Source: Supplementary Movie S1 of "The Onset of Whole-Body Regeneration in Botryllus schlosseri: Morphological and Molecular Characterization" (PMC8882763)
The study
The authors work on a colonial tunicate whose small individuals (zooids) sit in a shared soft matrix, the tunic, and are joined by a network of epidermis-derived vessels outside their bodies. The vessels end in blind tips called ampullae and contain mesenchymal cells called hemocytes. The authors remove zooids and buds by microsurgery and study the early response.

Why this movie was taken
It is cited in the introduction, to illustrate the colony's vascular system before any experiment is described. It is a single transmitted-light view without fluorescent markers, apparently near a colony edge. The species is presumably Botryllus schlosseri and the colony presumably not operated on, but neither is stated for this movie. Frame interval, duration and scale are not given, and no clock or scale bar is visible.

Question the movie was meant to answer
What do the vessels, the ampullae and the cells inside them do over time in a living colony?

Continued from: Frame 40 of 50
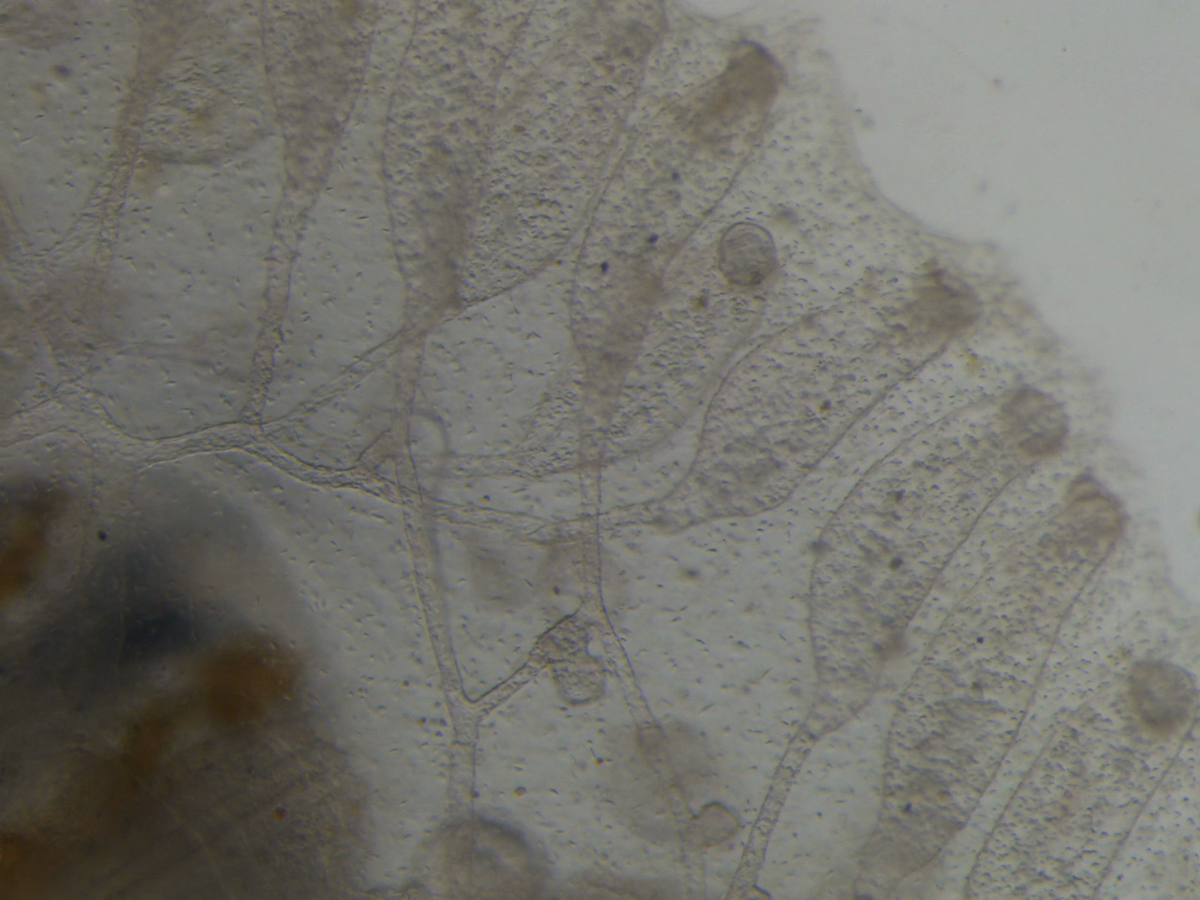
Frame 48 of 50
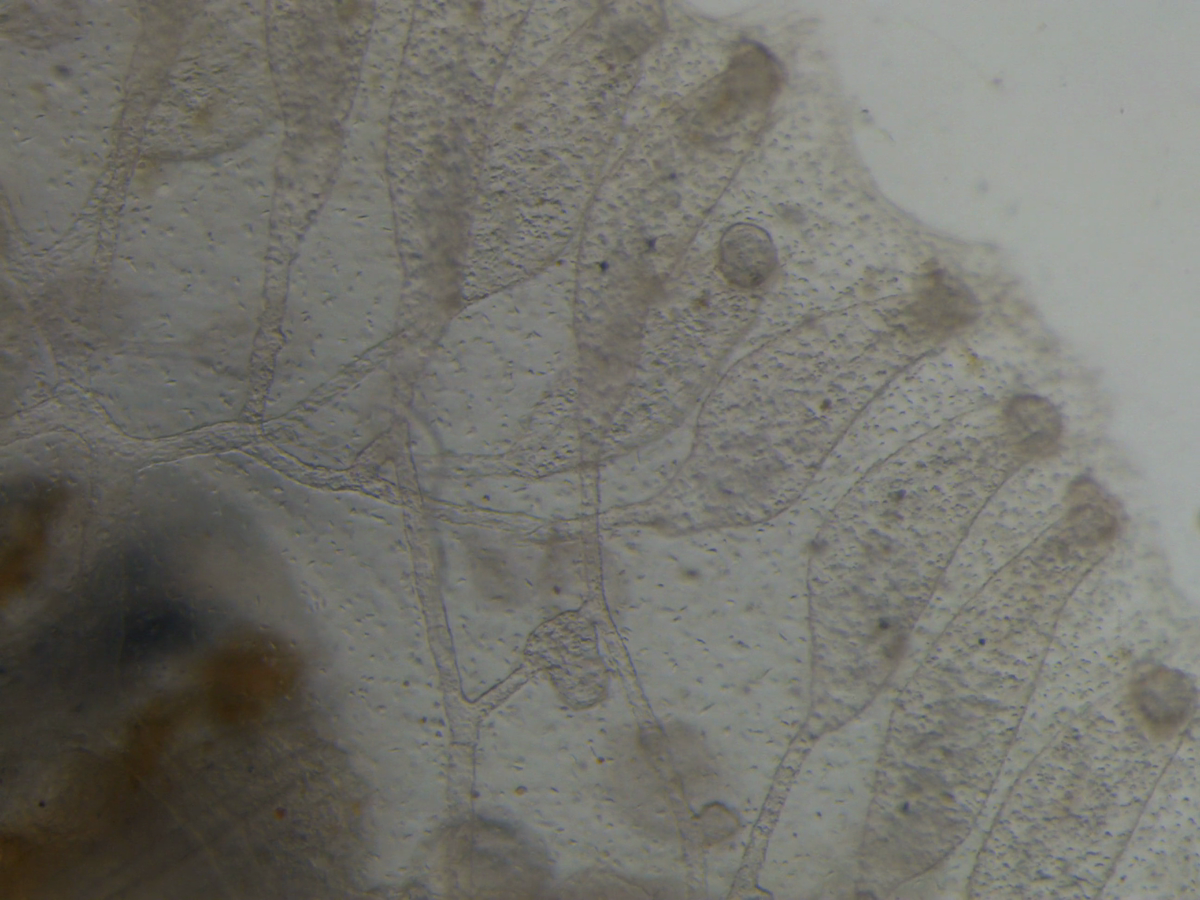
The contraction strengthens around the margin together, with the ampullae pushing hemolymph from their tip ends into their bases. The middle ampulla narrows behind its cap as its base bows outward, and the marginal ampulla beyond its neighbour narrows most, its cap growing more compact. Nearer the zooid, the stalk of a large inner ampulla nearly doubles in width. The ampulla with the two fixed dark cells widens only just above its stalk, while its tip end has barely begun to narrow. That part is probably filling from the vessels rather than from its own tip.

In the marginal neighbour, backflow carries the dark cell farther toward the base in one fast step. It then nearly stops beside a denser patch near the wall, short of the stalk and close to where it lay before its trip to the tip. The flow has probably slackened, or the cell has caught there, so there is no evidence that it leaves the ampulla.

A granular pouch on the small connecting vessel also rounds out, its wall changing from nearly straight to convex. It may be a side branch or small ampulla accepting displaced volume, although local wall relaxation could also explain this. The thread-like organism's hooked end opens at the upper junction, independently of the vessels.

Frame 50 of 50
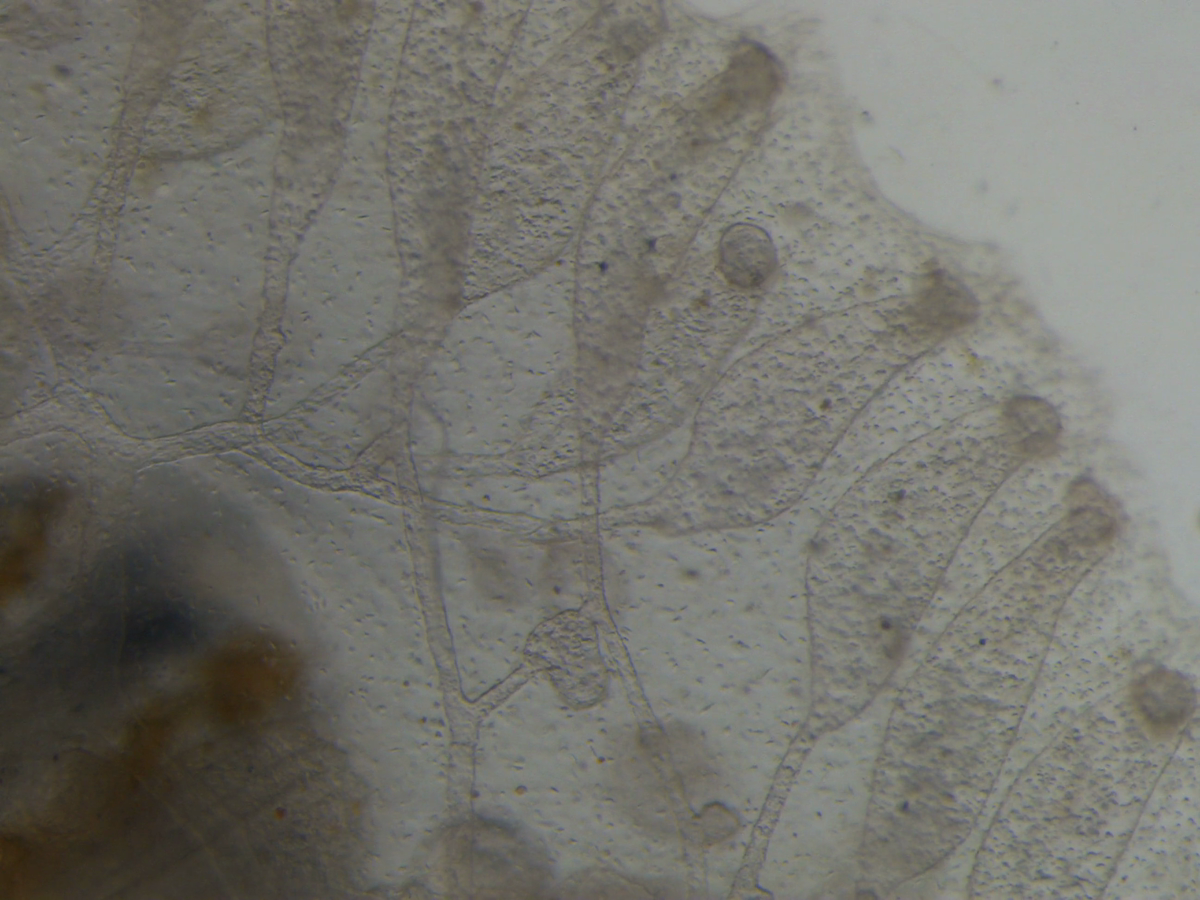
The marginal ampullae are still contracting as the movie ends. The change across this last step is small but of the same size as in the steps before it: the necks of the middle ampulla and its neighbours narrow slightly, the middle one's base widens a little more, and so does the wide stalk of the inner ampulla nearer the zooid. The epithelium is probably still shortening distally and displacing hemolymph toward the bases and vessels. In the marginal neighbour the dark cell stays beside the denser patch near the wall, so backflow there has slackened or the cell is caught, and it is not seen to enter the stalk. The two fixed dark cells also hold their place, and the granular pouch stays rounded, with no sign yet of returning volume.

The thread-like organism shifts only slightly at the upper junction while the vessels beside it stay still.

Overall, the movie supports a slow cycle of emptying and refilling that the marginal ampullae share closely and at least one inner ampulla follows late, with some hemocytes carried both ways. It does not show what drives the flow: ampullar contraction and heart-generated pressure remain compatible, and cells were never followed through a stalk.

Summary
The ampullae are blind epidermal sacs on a shared vessel network, and they hold and move hemolymph by changing shape. The interval is unknown, so times are frames; 20 of the 50 frames repeat the one before, leaving 30 distinct images. From frame 1 to about 15 the marginal ampullae narrow behind their caps while their bases, the inner ampullae and one stalk widen. Distal contraction probably displaces hemolymph basally, although the inner swelling could also be heart-driven filling.

Between about frames 15 and 31 the marginal tips reopen nearly together, and a dark hemocyte rides tipward in one ampulla. Another moves tipward earlier in an inner ampulla. The inner ampulla with two fixed dark cells runs late, its tip fully open only near frame 40. From frame 33 the travelling hemocyte slips back, and by 41–43 it lies where it started, short of the stalk. The marginal tips are still narrowing at frame 50. This is about one cycle of roughly 40 frames, too little to establish a regular rhythm. In other *Botryllus schlosseri* colonies, ampullae pulsate together about once every 90 s (PMC9720745), which would fit if this movie is sped up. The branching layout of the vessels does not change.

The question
The movie answers it partly. Ampullae clearly alternate between narrow and open tips (narrow near frame 15, open near 30, narrowing again by 50). Four marginal ampullae turn within a few frames of each other, while the inner one reopens about ten frames later. The stalk of a large inner ampulla widens almost threefold by frame 15, halves by 40 and widens again by 50, whereas narrow connecting vessels hold their course and width. Some hemocytes move both ways, shown by the dark cell in the marginal neighbour (frames 18–43), while others stay put.

What drives this is not shown: ampullar contraction and heart pressure both fit, and no heart is visible. At the end the ampulla with two dark cells widens above its stalk while its own tip hardly narrows, so some filling probably comes through the vessels. No cell was followed through a stalk, and without a time scale there is no rate or period in seconds.

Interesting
1. The granular pouch on the connecting vessel is rounded near frames 8–15 and 45–50 but slimmer at 1 and 25–31, so it swells when marginal tips are narrow. It may be a small compliant reservoir. I am fairly sure of the shape change, less of its role. Measuring pouch and tip widths over many cycles, with tracer injected into the vessels, would test this.

2. Two dark cells stay almost fixed in one ampulla throughout while another hemocyte travels. They move apart and together again as the base widens and narrows, so they may adhere to the epithelium, as resident or phagocytic cells could, or be pigment cells outside the lumen. The retention is clear; their identity is not. Optical sectioning, particle uptake and cell-type markers would distinguish these.

3. A thread-like organism bends and coils among the vessels from the lower fork, where it already lies in frame 1, to the upper junction. It is probably a nematode on or in the tunic, harmless or parasitic. I am confident that it moves independently, but unsure of its depth and identity. Focal sectioning, isolation and DNA barcoding would settle this.

